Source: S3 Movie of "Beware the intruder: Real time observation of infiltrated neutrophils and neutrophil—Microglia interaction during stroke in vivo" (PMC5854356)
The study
The authors make a small cortical stroke in mice by photothrombosis (Rose Bengal injected into the blood, then green laser light through a cranial window) and film immune cells in the living, anaesthetised brain by two-photon microscopy. Where neutrophils go after a stroke, and how they and microglia behave towards each other, was debated.

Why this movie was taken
It looks at both cell types together, 24 h after photothrombosis. The mice are bone marrow chimeras: irradiated CX3CR1-eGFP hosts, whose microglia are green (eGFP), given Catchup-IVM bone marrow, whose neutrophils carry tdTomato (shown in magenta). Single view; z-stacks of 15 images 1.5 µm apart, taken every 30 s for 16 min. Scale bar 20 µm; a time colour bar with a clock in minutes is printed at lower right. The paper does not identify the other green structures in the view.

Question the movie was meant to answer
What do the green microglia and the magenta neutrophils do over time, in shape and position, and is the behaviour of one related to the other?

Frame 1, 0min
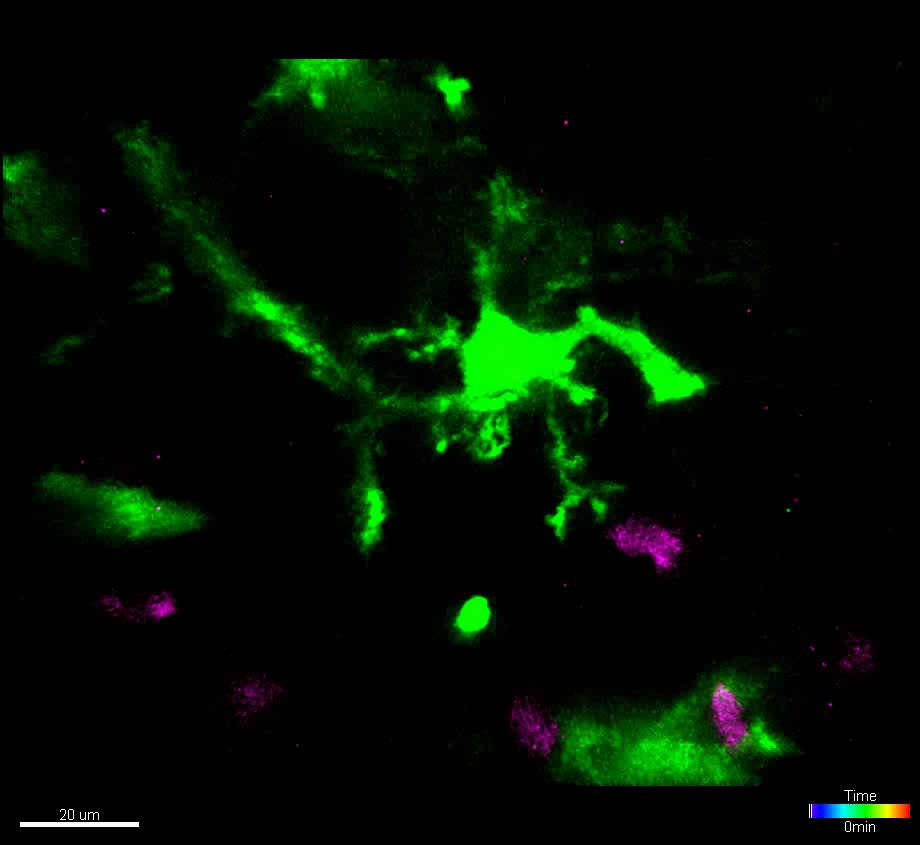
Cortical tissue one day after a photothrombotic stroke holds two kinds of immune cell with different origins. Microglia are resident macrophages, and in healthy cortex their fine processes constantly extend and retract, sampling the tissue around a fairly still soma. They can also enclose and digest debris or cells. Neutrophils come from the marrow through the blood and crawl by amoeboid movement, elongating and rounding as they go. In this chimera eGFP reports CX3CR1 expression in host microglia, and tdTomato marks donor neutrophils, so the film can test whether process movements follow neutrophil movements.

At the start, one large microglia dominates, with a swollen-looking soma roughly 15 µm across and a few processes, some stout, rather than an even, fine arbor. This suggests activation, though one cell without a healthy control cannot prove it. One thick process ends in a broad tip, and small loops beneath the soma could be phagocytic cups. About six neutrophils are scattered nearby, several elongated or bent, which fits crawling cells. One lies a few micrometres from a branched microglial process, and another overlaps an unidentified eGFP structure. If this is a projected stack, overlap need not mean contact. Neither movement nor engulfment can be judged yet.

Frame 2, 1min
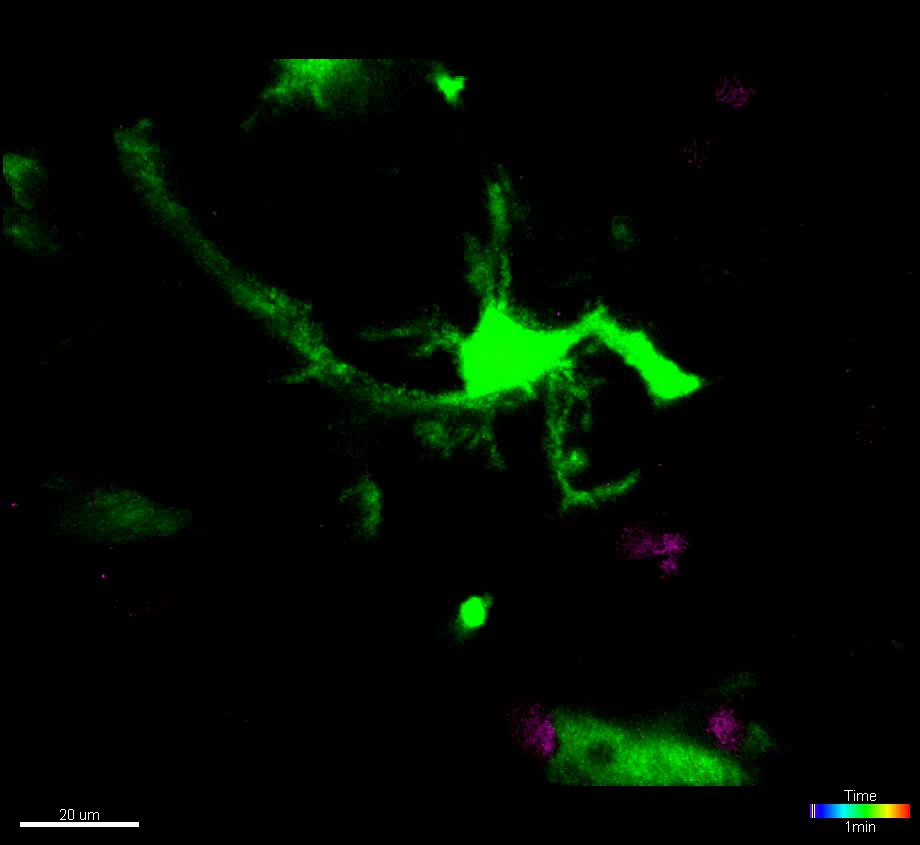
The microglia remodels its fine processes while its soma and thick, broad-tipped process stay put, the usual division between an anchored body and an actin-driven, motile periphery. The branch nearest a neutrophil loses its downward tips and now ends in a longer side arm. Its gap to that neutrophil widens from about 3 to 8 µm, so there is no sign of reaching for it. The loops beneath the soma have become faint, frayed projections with no neutrophil inside, which weakens the phagocytic-cup reading and fits short-lived ruffles better.

The neighbouring neutrophil changes outline but barely moves, and the one at the unidentified eGFP structure becomes rounder. Others fade on the left and right while two appear above. These may be crawling through the imaged depth, but both labels dim and the eGFP structure sharpens, so a shift in depth could explain part of the turnover and of the process changes.

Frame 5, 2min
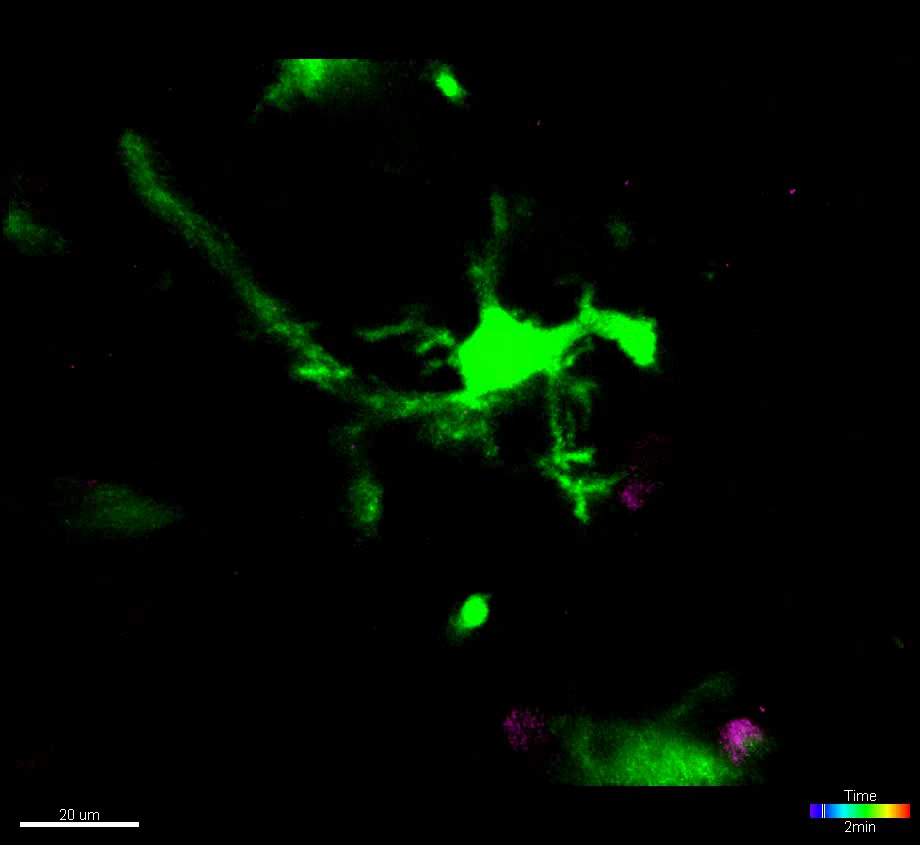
The neutrophil closes the gap with the microglia: it rounds up, then crawls about 9 µm in some 90 s to the branch's side arm, a pace typical of amoeboid migration. The side arm had curled upward with a thickened tip beforehand, but most of the approach is the neutrophil's. Once they abut, the arm shortens and the branch sprouts a downward tip and a side twig. The neutrophil shrinks in view and a faint streak of tdTomato appears above it, probably a protrusion or the cell sliding past. No cup encloses it, and true contact in depth remains unproven.

The thick process, which I had called anchored, steadily retracts by roughly 8 µm and blunts, probably by actomyosin contraction. It begins before the neutrophil reaches the branch and no neutrophil touches it, so contact is an unlikely trigger. The soma stays put.

Another neutrophil appears briefly to the right and is gone within 30 s, perhaps crossing the imaged depth or carried in blood.

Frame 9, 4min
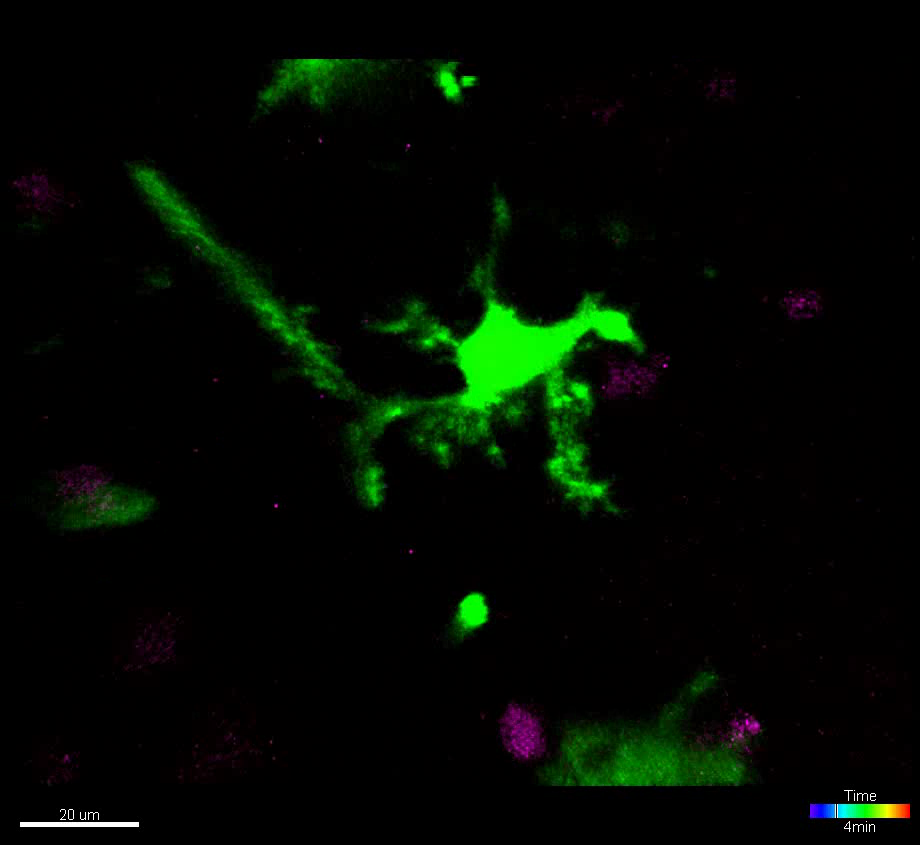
The neutrophil leaves the branch without being held. The faint tdTomato streak above it was its leading path: its body shifts there, about 11 µm, within 30 s, then slows, ending about 19 µm away after two minutes. It dims on the way, then lies between the upper branch and the thick process, a crawling cell probably threading the space between them. It looks broader at the end, but only as the whole tdTomato channel brightens, so spreading is uncertain.

The microglia does not chase it. The distal arm it abutted frays and shortens, while the branch's upper part becomes thicker and lacier beside its new position. The thick process retracts a little further, pauses, then extends a small point toward the neutrophil, leaving an apparent gap of only 1–2 µm. That could be local probing or chance remodelling; no cup forms. The long process opposite shortens by about 5 µm with no neutrophil at its tip, so remodelling does not require apparent contact.

Several neutrophils become visible across the field in the last 30 s. Background in empty tissue and the weak bleed-through over the soma rise at the same moment while eGFP does not, so tdTomato is being detected more strongly; this is not sudden recruitment.

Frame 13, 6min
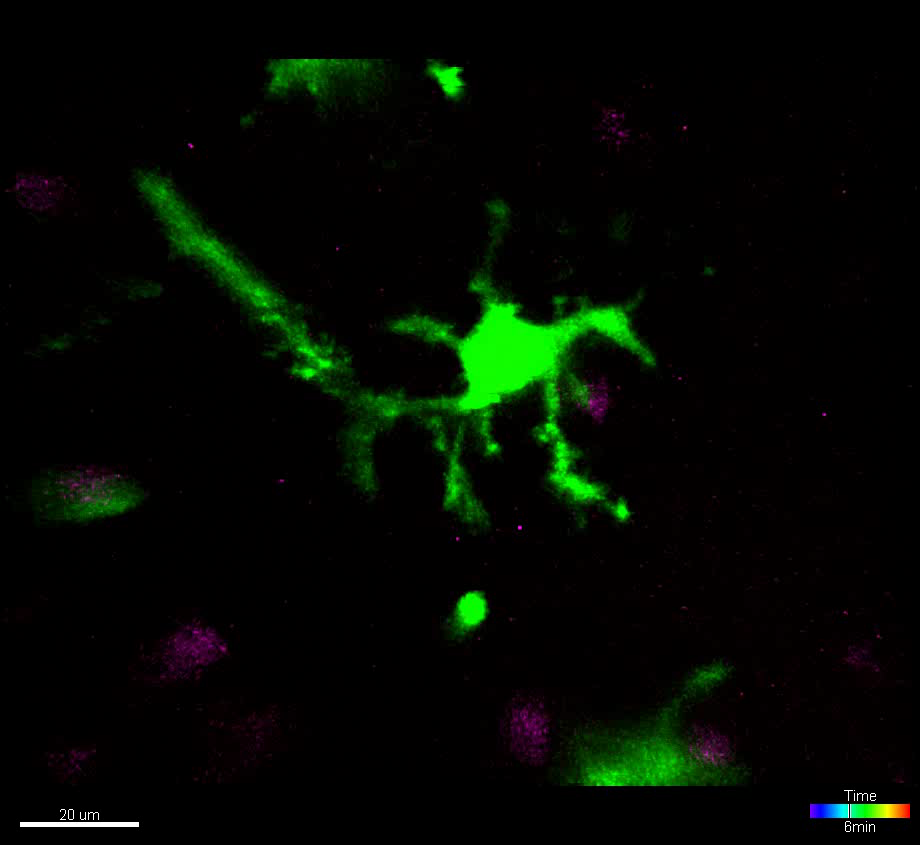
The neutrophil crawls back toward the microglia, which now partly surrounds it. Over the first minute it moves about 6 µm into the pocket between soma, thick process and branch. The branch's upper part then sends short curved twigs beneath it, which gather into a bright knob overlapping its lower edge. This is the most suggestive response so far, since the twigs form where and when the neutrophil arrives, and could be a phagocytic cup starting.

By the end the knob has faded and the smaller-looking neutrophil lies beside the branch, about 5 µm lower. A cell slipping out of the imaged depth would look similar to one being taken up, so engulfment is unproven. The thick process meanwhile thins and lengthens its tip over the pocket.

Away from any visible neutrophil, the frayed veil beneath the soma resolves into discrete processes, one growing roughly 10 µm in 90 s, so spontaneous remodelling continues. A neutrophil far from this microglia also crawls about 7 µm.

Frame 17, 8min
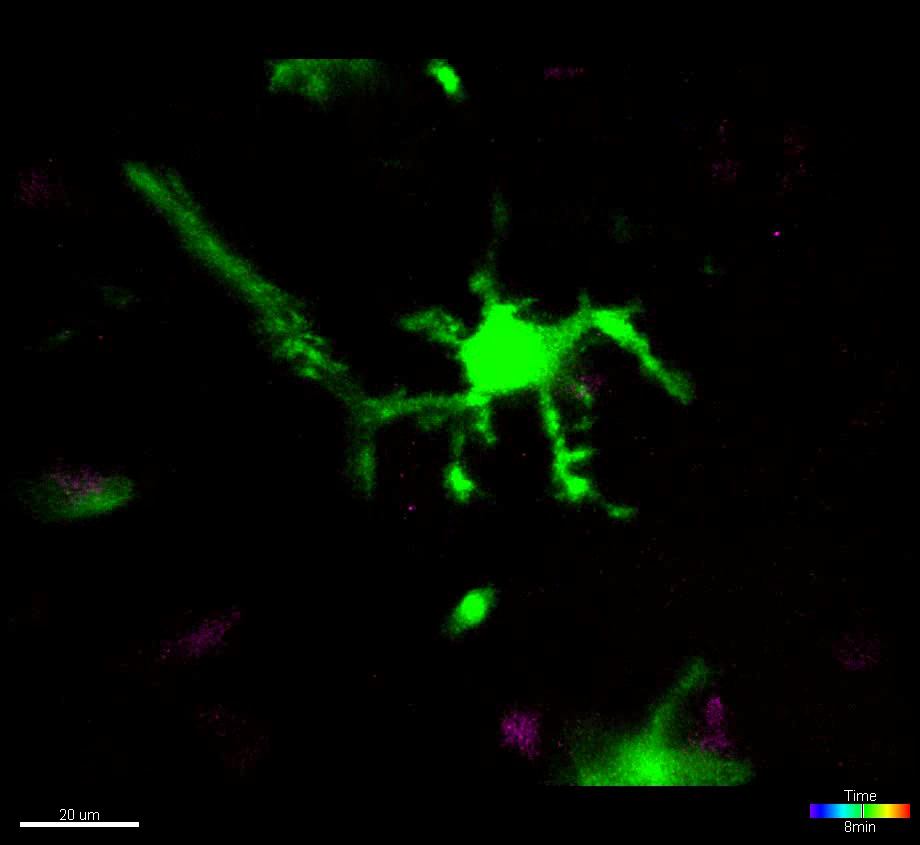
The microglia now arches around the neutrophil in the pocket, but does not clearly swallow it. The neutrophil expands back to about 8 µm and rounds up within a minute, so its earlier shrinkage was not completed uptake; part of it was probably outside the imaged depth. As it rounds, the tip of the thick process thickens and hooks over it.

The neutrophil's tdTomato then fades abruptly and intermingles with a faint eGFP veil between soma and branch. A thin lamella could be covering it, or the cell could be slipping deeper; other neutrophils also dim, so signal loss alone is weak evidence for engulfment.

Meanwhile the thick process grows about 7 µm in a minute, past the neutrophil's outer side, so its tip is not homing in. The branch adds short twigs facing the pocket, while a process beneath the soma condenses into a knob with no neutrophil nearby. Local response and ongoing spontaneous remodelling therefore remain hard to separate.

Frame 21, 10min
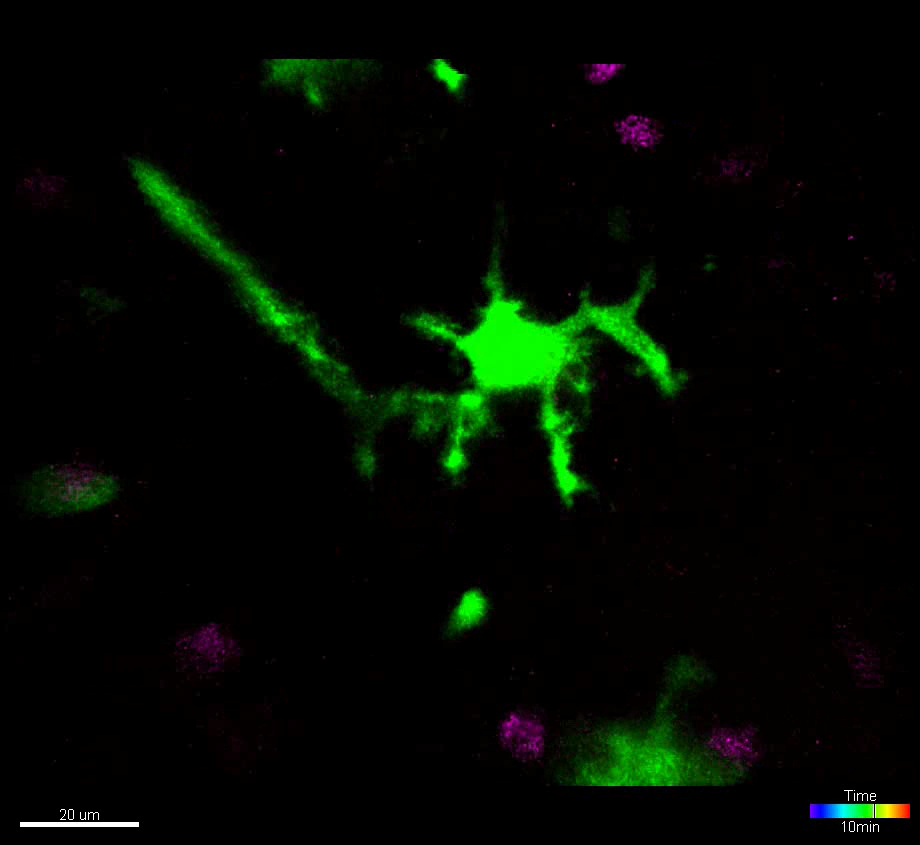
The neutrophil in the pocket drops out of view and then only just begins to reappear as the microglia builds a lacy, looped lamella where it had been. Its tdTomato fades over about a minute while other neutrophils brighten, so a general loss of signal cannot explain this. At about 9.5 min nothing above bleed-through is left; 30 s later, as the loops become clear, a very faint trace returns inside them, beside the soma. The loops could be a phagocytic cup closing late or ruffles. Digestion would hardly erase tdTomato, a fairly acid-resistant protein, this fast, and would not restore it, so the neutrophil more likely slipped to the edge of the imaged depth.

Similar small loops form on the other side of the soma with no neutrophil there, which weakens a cup-specific reading. The thick process sprouts a side branch about 8 µm long, away from the pocket. A neutrophil shows faintly some 26 µm beyond it 30 s before the branch is clear, is out of view as it forms, and is seen again about 20 µm away. This order does not exclude a cue from that cell, but nothing shows one. The lower branch withdraws its distal arm.

Elsewhere, an elongated neutrophil rounds up, and another moves several micrometres and rounds beside the lower eGFP structure: both are still actively changing shape.

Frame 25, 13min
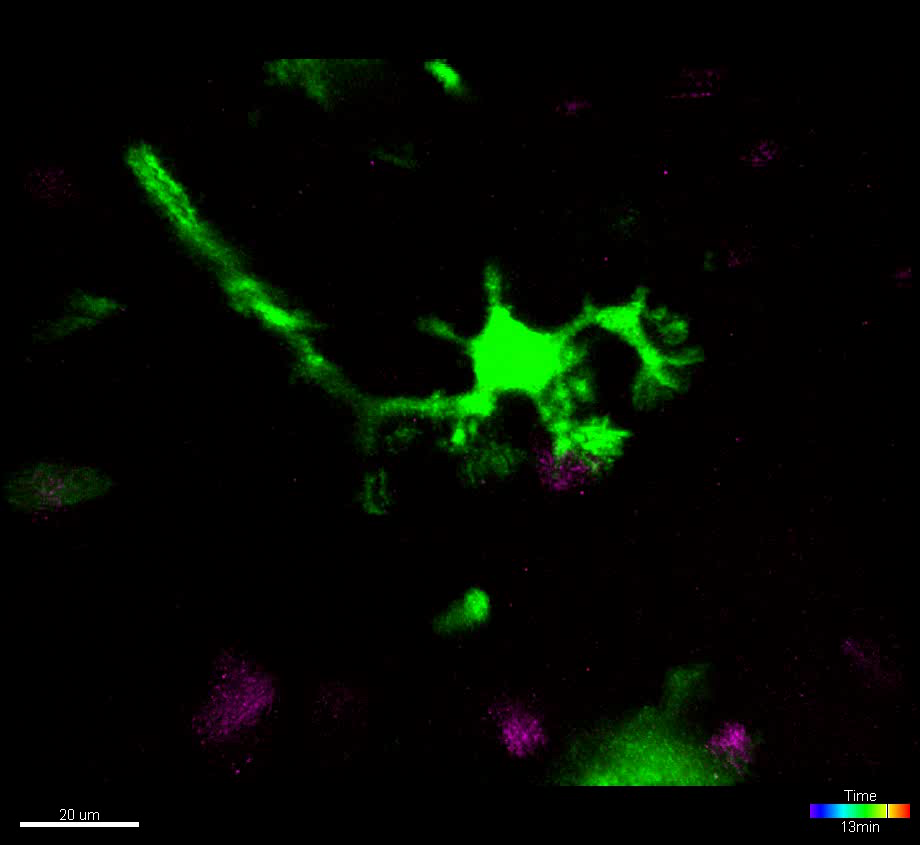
The neutrophil brightens inside the microglia's lacy loop and crawls out, so the pocket did not hold it. Its tdTomato strengthens beside the soma, then lies in two parts on either side of the branch as the branch's stem thins to a gap. It continues to the branch tip, a path of roughly 17 µm in 90 s, brightening and rounding before it spreads. This is probably the same cell squeezing past the branch: a companion film of this field carries one unbroken track across the gap in signal. That joining is the trackers' inference, and another cell arriving from depth cannot be fully excluded. Its intact return argues against digestion.

The microglia shortens the branch, then within 30 s spreads its end into a frilled lamella about 11 µm wide, overlapping the neutrophil's upper edge but extending largely away from it. That could be a contact-triggered ruffle or a new cup. Yet the thick process also sprouts loops and leaflets, and a small loop forms below the long process, with no neutrophil visible at either. In the wider companion view, another microglia also raises looped lamellae with no neutrophil beside them. Ruffling has therefore become widespread, and neutrophil contact alone cannot explain it, although sharper focus may exaggerate the detail.

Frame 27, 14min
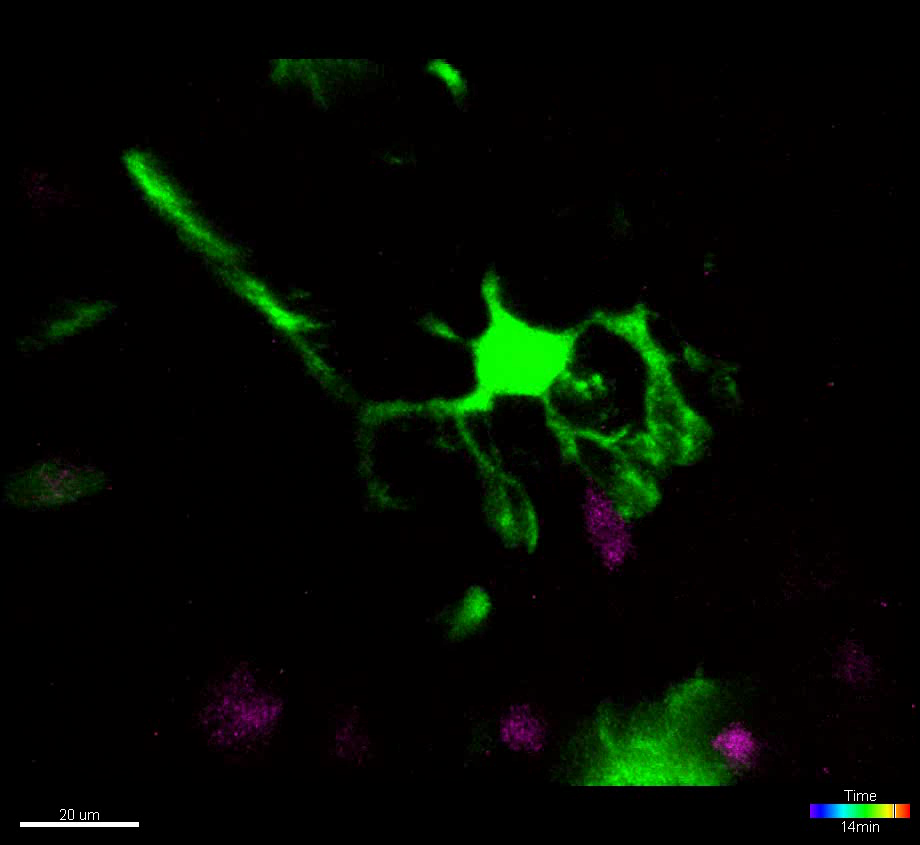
The neutrophil crawls away from the microglia while the microglia's lamella advances alongside it, the closest thing to following so far. The neutrophil stretches to about 14 µm and moves some 12 µm in a minute at a steady pace, as a polarised amoeboid cell does. The branch's frilled end fans out about 8 µm in the same direction and still abuts the neutrophil's rear and flank, but does not wrap its front or stop it.

The thick process also grows roughly 10 µm this way, and its end meets or overlaps the branch, so that with the soma they ring the pocket. That ring forms after the neutrophil has left and encloses no clear tdTomato cell, so it is not uptake of this one.

A process beneath the soma lengthens even more, by about 15 µm, into a stalked, cup-like end with no neutrophil inside. Several processes thus advance on the same side, which could reflect a shared diffusible cue, perhaps from the neutrophil or injured tissue, or ongoing sampling. The largest advance being one without a neutrophil weakens the case for pursuit. Neutrophils farther away hardly move.

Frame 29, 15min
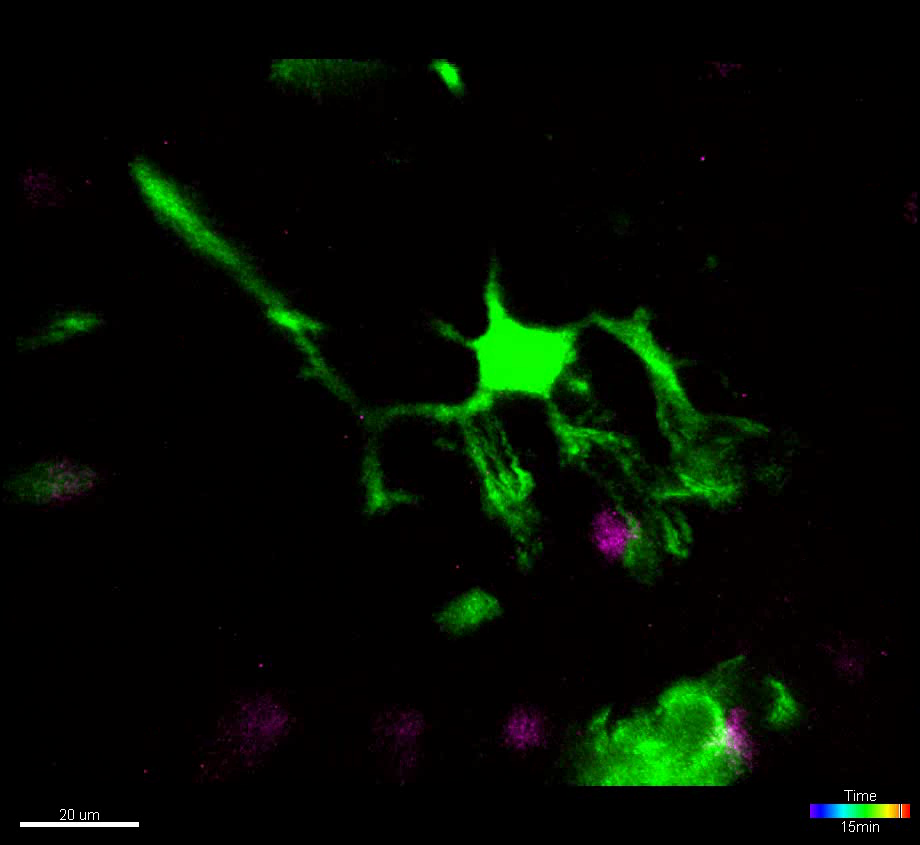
The neutrophil halts and rounds up against the microglia, and the microglia's lamella then grows past it. The neutrophil shortens from about 14 µm to 11 µm within 30 s and to about 9 µm by the end of the minute, probably losing its front-rear polarity, and it stays put over the last 30 s. The branch's frilled end overlaps its flank as it rounds and extends about 10 µm over the minute, passing alongside rather than closing around it. A companion film renders the same cells from a slightly different angle and also shows this overlap, which favours real proximity without proving contact. Adhesion could have stopped the neutrophil, but neutrophils also pause unaided.

The ring around the empty pocket loosens as the branch splits into thin leaflets and the thick process broadens and sends out a spike away from the neutrophil. The process beneath the soma becomes multi-stranded, with no neutrophil there, so ruffling remains general.

The lower eGFP structure resolves into folds and an empty loop, with the neighbouring neutrophil appearing narrower and overlapping its edge. The wider view shows a stout cell body with processes, so it is probably a second microglia; it could be pressing on the neutrophil, though a shift in depth would also sharpen it.

